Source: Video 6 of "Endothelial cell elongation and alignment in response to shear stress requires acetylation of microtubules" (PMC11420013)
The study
The authors culture human endothelial cells (aortic or umbilical vein), keep them static or expose them to laminar shear stress (20 dynes/cm2), and test how drugs or gene knockouts that target microtubules or their acetylation affect the cells.

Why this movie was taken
It is one of a set of live recordings used to monitor microtubule dynamics under different treatments. The cell is transfected with EB3-GFP (green), which the authors use as a marker of microtubule growth and polarity. Single panel, spinning disk confocal, denoised; by the methods, one image every 2 s for 2 min. Scale bar 20 µm. No treatment label or clock is printed. The set includes DMSO control, taxol, nocodazole, colchicine, tubacin, 5z-7-oxozeaenol, and HDAC6 or aTAT1 loss, each static or after 48 h of flow. Which one this is remains unsure; file order might suggest taxol with flow, but this is not confirmed.

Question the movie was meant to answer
How do the EB3-GFP signals behave over two minutes in this cell, and does their behaviour differ between regions of the cell?

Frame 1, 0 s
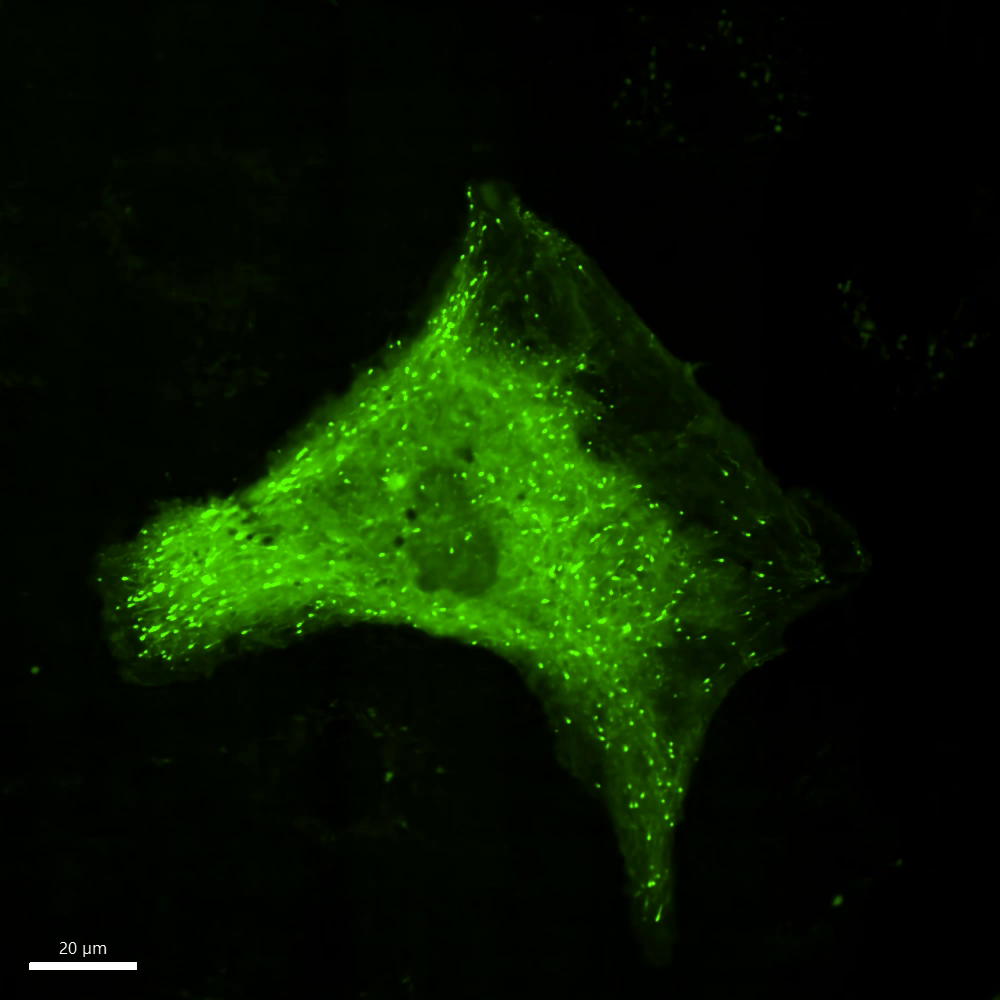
This endothelial cell is filled with microtubules, stiff polymers of tubulin that usually have their minus ends near the centrosome or Golgi and their plus ends toward the periphery. EB3 binds the young, GTP-like tubulin cap at a growing plus end and comes off as the cap matures, so EB3-GFP normally marks growing ends as comets that vanish when growth stops. The paper's side-by-side movie shows this same cell labelled taxol plus flow. Taxol stabilizes microtubules, so the movie will test whether ends still advance, how fast, in which direction, and whether regions differ.

At the start, the cell carries hundreds of EB3 spots over a haze of soluble EB3, which is weaker over the nucleus. The compact bright focus beside the nucleus is probably the centrosome. Spots crowd the broad protrusion and line up along the narrow arms, suggesting that microtubules are bundled or guided there, but are sparse in the thin lamella on the opposite side. Faint filaments there may be EB3 along microtubule lattices, as happens with overexpression.

Most spots are short dots rather than long comets, which could mean slow growth or small caps. A few in the protrusion do carry tails that trail back toward the cell body, as ends growing outward would. So many plus-end-like spots argue against a complete block of growth, but one frame cannot separate growing ends from stalled EB3 patches.

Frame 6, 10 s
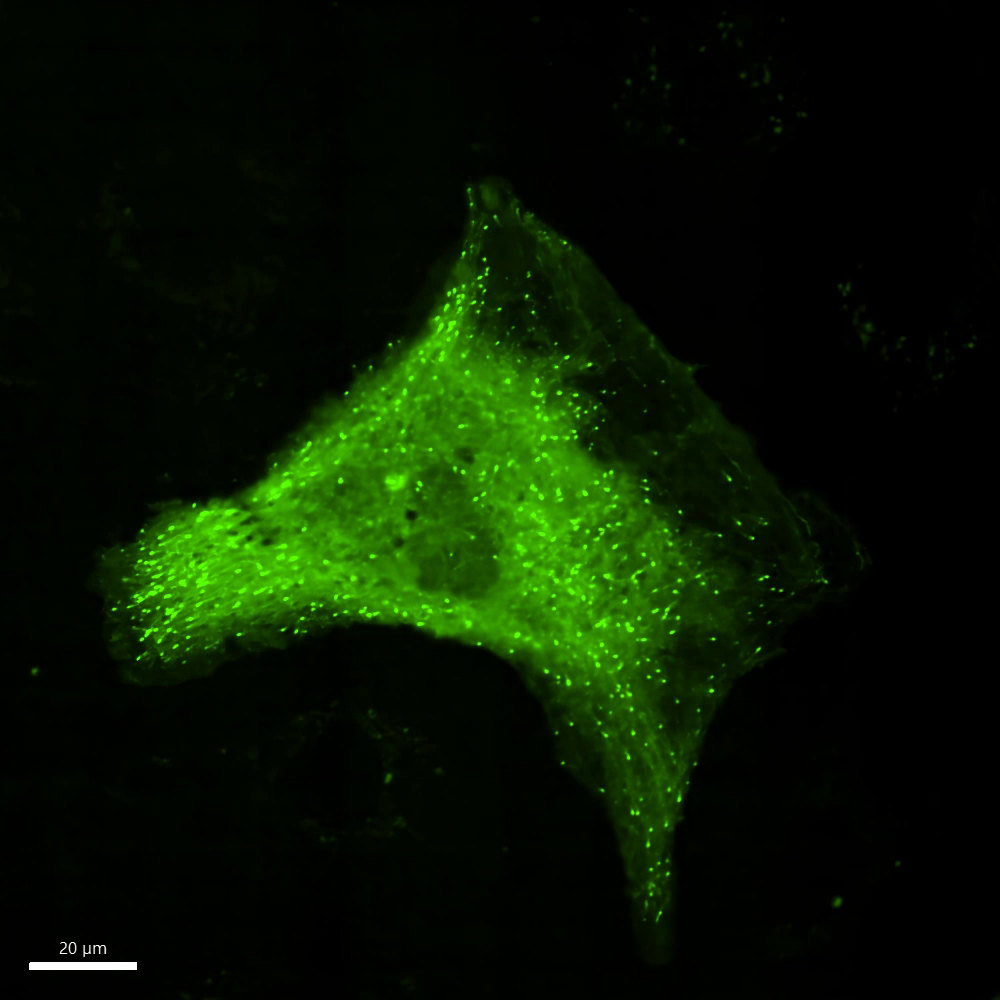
Microtubule ends are growing outward into the cell's extensions, slowly and steadily. Over these 10 s EB3 dots advance along straight paths at roughly 6-7 µm per minute, about 1 µm in all. In the broad protrusion, about four of every five dots with a clear heading move toward its margin, and in the lower narrow arm nearly all do. The upper arm shows the same outward bias. So microtubules in these extensions mostly point their plus ends outward. In the crowded body beyond the nucleus, headings are mixed. The number of dots stays the same, so ends that lose EB3 are being replaced.

The pace is low: untreated umbilical vein endothelial cells averaged about 11 µm per minute in other work (PMC3672205). That would fit a partial taxol effect, though one cell cannot show it.

In the thin margins, some EB3 marks at the cell's corners and in the sparse lamella barely shift while others nearby advance. These could be ends paused or captured at the cortex, perhaps near adhesions, or EB3 held on stable lattice. The perinuclear focus stays put, consistent with a centrosome, and the cell outline hardly changes, so crawling does not explain the movement.

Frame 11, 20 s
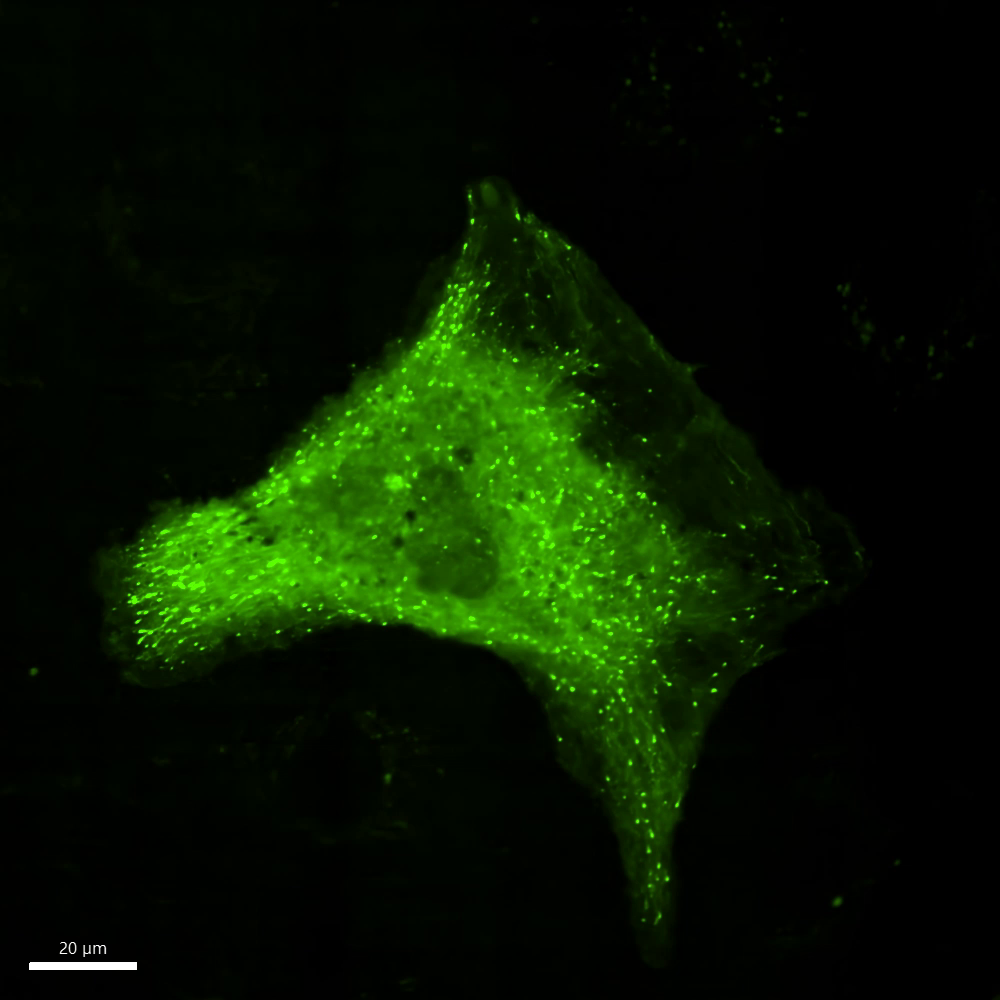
Outward microtubule growth continues at the same slow pace. In the broad protrusion and both narrow arms most EB3 dots with a clear heading again move toward the margin at about 6-7 µm per minute, while the overall number neither falls nor builds up. New or rescued ends must therefore be replacing those that pause or shrink. In the paper's control cell under flow, dots advance about three times faster, near 19 µm per minute, so growth in this taxol-labelled cell is probably slowed rather than blocked. That compares one cell with one cell.

In the broad protrusion, the dots travel along its long axis, so its microtubules run roughly in parallel. Most end in a band several micrometres short of the cell margin, perhaps because ends pause there or because actin in the rim limits their entry.

The narrow arm has a similar limit: its outermost EB3 marks lie about 9 µm behind the true end of the arm. EB3 also persists at the corner of the sparse lamella, where it could be a captured end or successive arrivals. The curved filaments in the lamella persist too, which suggests EB3 on longer-lived lattice, though overexpression could do this without taxol.

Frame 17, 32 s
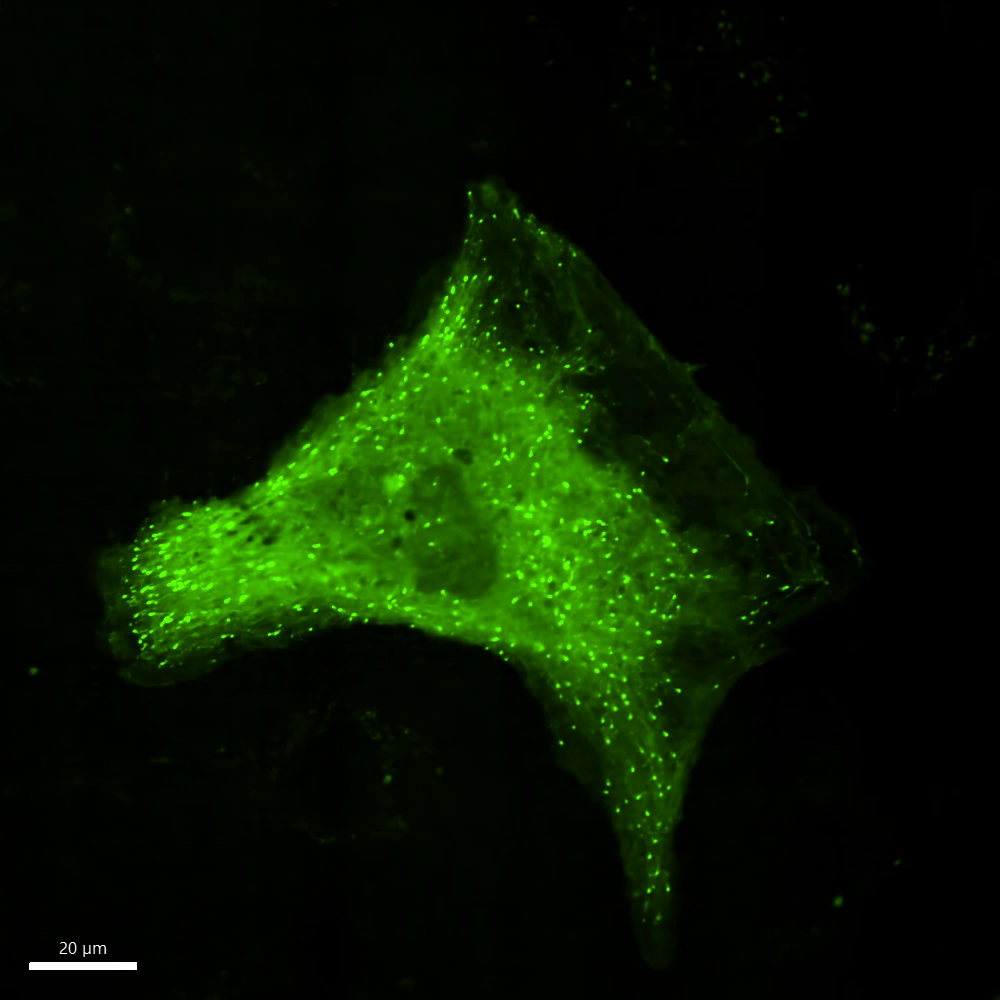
The array behaves like a steady-state population of growing ends, with no burst or decline over these 12 s. EB3 dots in the broad protrusion and the arms keep moving outward at about 6-7 µm per minute, almost without exception in the lower narrow arm. Dots over the nucleus also advance, but without a common heading. In other cells, saturating taxol usually suppresses growth and depletes such comets, so this sustained growth argues against a full block but fits a partial one.

In the broad protrusion, individual ends advance while the band where they end keeps its distance from the margin. Ends keep reaching this limit and then probably pause or shrink, rather than advancing with the edge.

In the sparse lamella, the EB3 mark at the far corner held its place until about 26 s and then dimmed to less than half, while other ends grow toward it from the body side. This looks like one end waiting at the corner and then losing its cap. The marks near the narrow arm's end remain but are weaker, which would fit the same fate.

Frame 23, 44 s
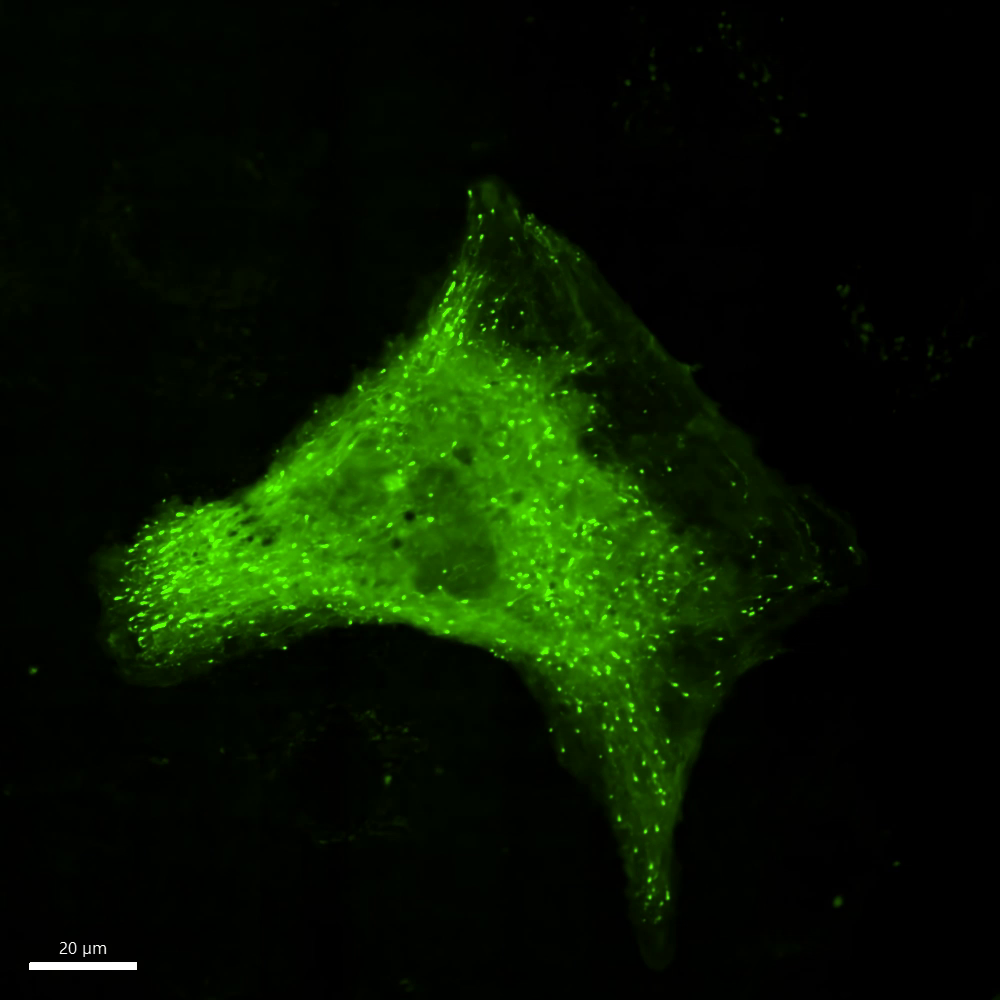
Microtubule growth continues without a change of state: EB3 dots keep moving outward in the protrusion and arms, dots over the nucleus advance along varied headings, and their number stays about the same. The centrosome-like focus holds nearly still.

The clearest local change is in the narrow arm, where several EB3 marks now cluster just behind the outermost one. Nearly every dot with a clear heading in this arm moves toward its end, so the cluster forms as successive ends grow along parallel tracks and reach the same zone. The broad protrusion keeps its limit: only about five dots lie within 4 µm of the margin, as many as at the start, so a few ends pass the usual stopping band throughout.

In the sparse lamella, the corner mark was dim at 32-34 s and is bright again by about 42 s as another end moves up to it. The corner is therefore probably visited by successive ends rather than holding one captured end, though rescue of an end already there could look similar. The curved filament looks less distinct, but its signal is nearly unchanged, so a small focus shift may account for it.

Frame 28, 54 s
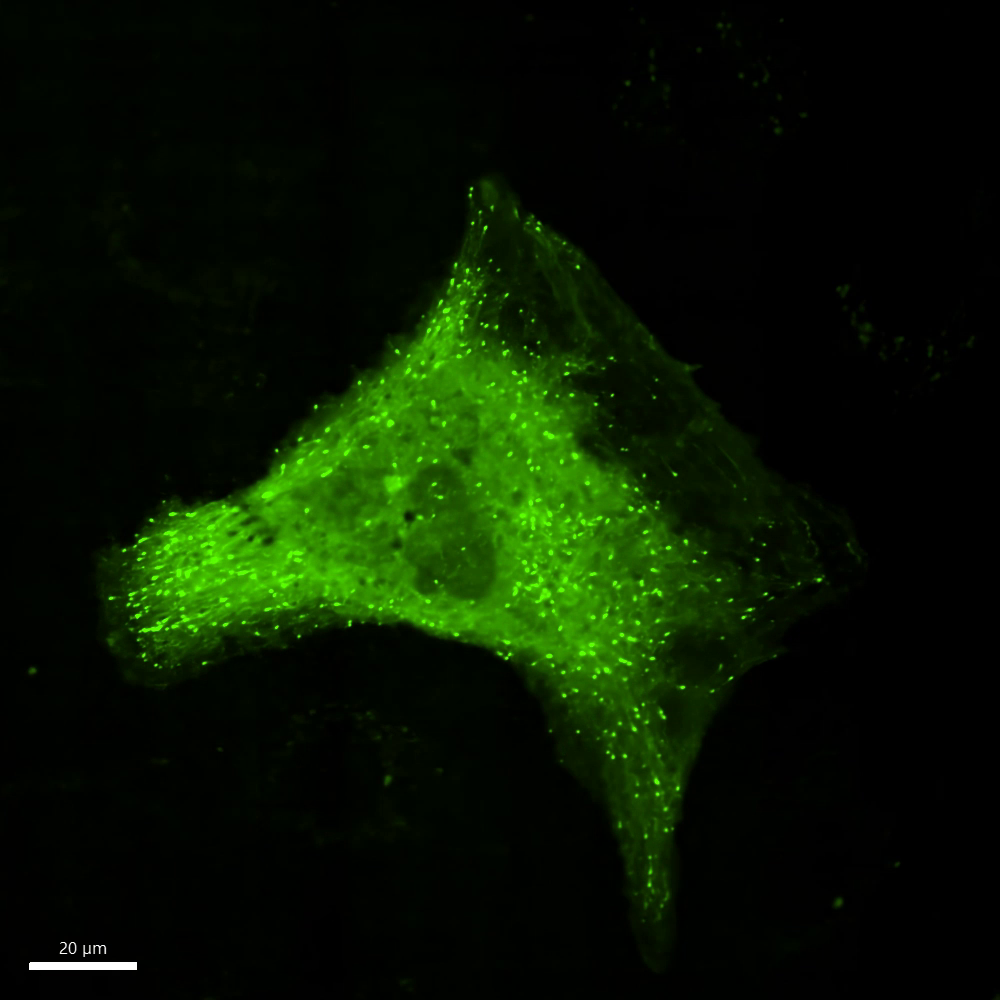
Microtubule growth remains in steady outward flow, with no regional burst or collapse. EB3 dots in the broad protrusion and arms keep advancing toward the margins at about 6-7 µm per minute, and dots in the cell body move along mixed headings at similar abundance. The centrosome-like focus stays put.

In the narrow arm, EB3 marks now form a short file along its axis behind the outermost ones. Most with a clear heading move outward, so several ends are following each other along shared or parallel tracks. The broad protrusion keeps its aligned marks and mostly empty rim, with only a few ends beyond the usual limit.

At the upper corner, the cell margin begins to push outward after about 48 s, while the nearest bright EB3 end is still several micrometres behind it. The extension therefore probably starts without a growing end pushing at the edge.

In the sparse lamella, one mark near the corner persists while the outermost one fades and other dots advance. Ends there seem to differ in how long they keep EB3, which fits a mix of growing and paused ends.

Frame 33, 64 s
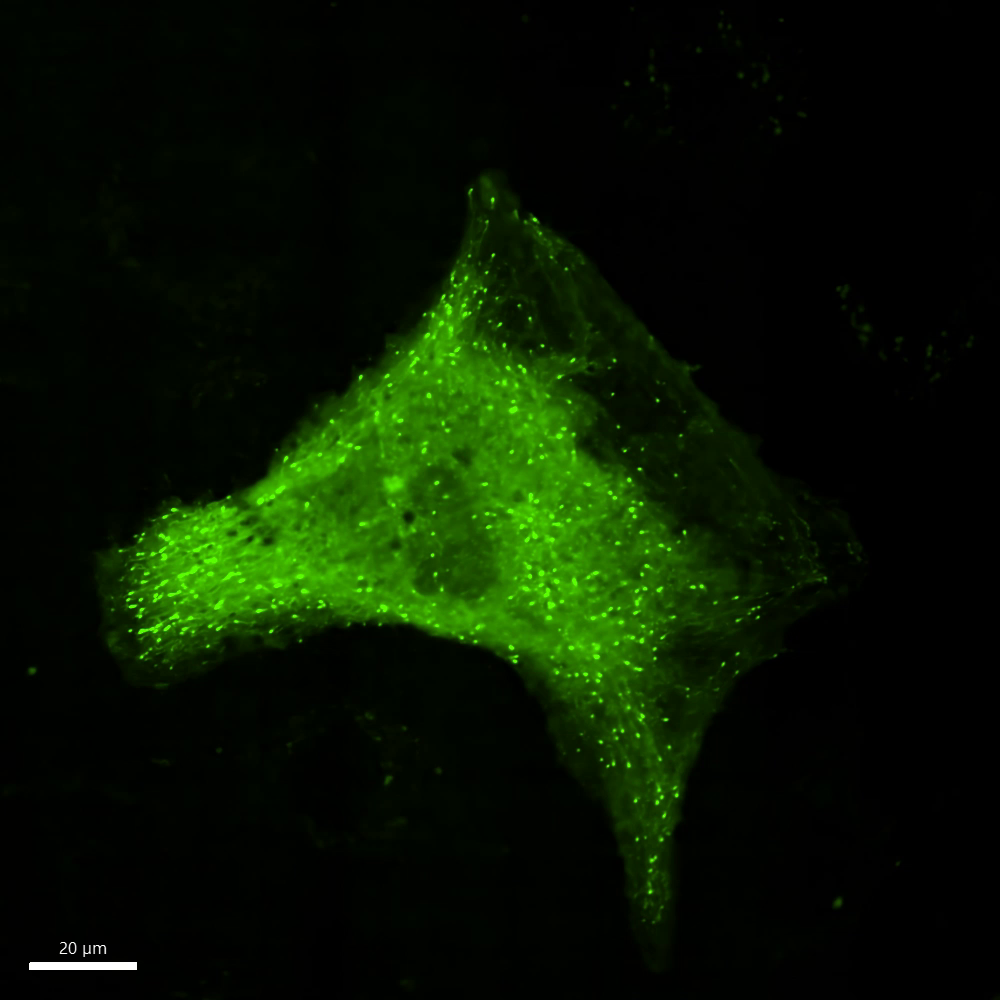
Microtubule growth still runs outward at a steady pace at about one minute. EB3 dots in the broad protrusion and the arms advance toward the margins at 6-8 µm per minute without a lasting rise or fall in number, so ends that lose their caps are being replaced at a similar rate.

The upper corner is the new event. Its margin moves outward and narrows between 54 and 64 s, and one bright EB3 end grows into this tip at about 6 µm per minute. The end is still about 6 µm behind the leading edge, so it follows the extension rather than driving it at the edge. Actin growth is the likelier cause, but nothing here reports actin.

In the sparse lamella, faint EB3-lined filaments now show more clearly, several of them converging on the far corner, where the mark has dimmed by about half since 58 s. This suggests that the corner is a shared endpoint of several microtubules, where ends arrive, wait and lose their caps in turn. The nuclear outline looks softer, so a small focus shift may have helped reveal these filaments. The narrow arm keeps its file of outward-moving dots, and the broad protrusion its mostly empty rim.

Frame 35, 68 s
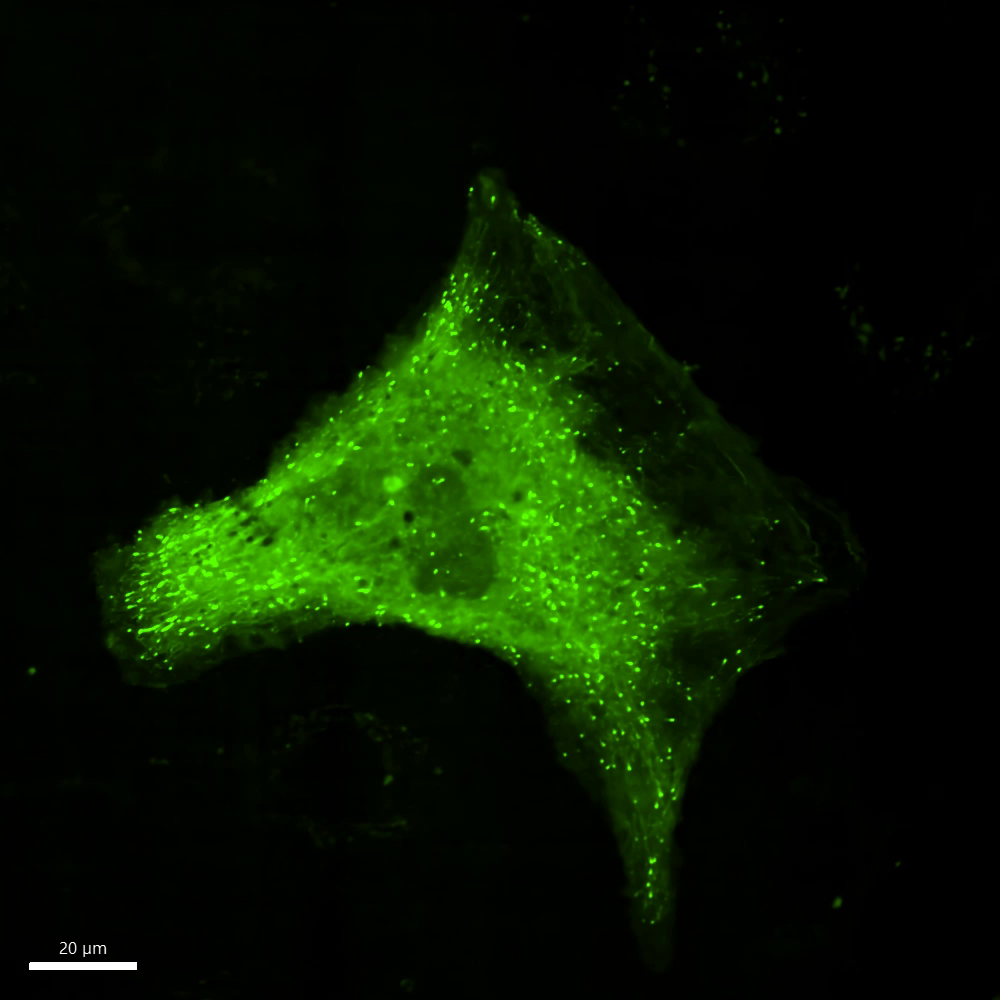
The growing-end population is essentially unchanged over these 4 s. At this cell's pace of about 7 µm per minute, a growing end covers only about half a micrometre in this time, and EB3 dots over the nucleus shift by about 0.2-1 µm. A dot that seems almost still here may therefore be growing normally for this cell, and 4 s is too short to call it paused. In the broad protrusion and the lower narrow arm most headings remain outward.

At the upper corner, the bright EB3 end continues up the narrow tip, still more than 5 µm behind the edge.

In the narrow arm, the axial file is still there and the mark nearest its outer limit has brightened, consistent with an end arriving along these tracks at a site where ends linger. In the sparse lamella, the far-corner mark is bright again after its dimming at 62-64 s, as a new arrival or rescue would make it, while fainter EB3 farther out is harder to see. The nucleus is more sharply outlined again, so a focus shift could explain that fading. Nothing here indicates a new state of the array.

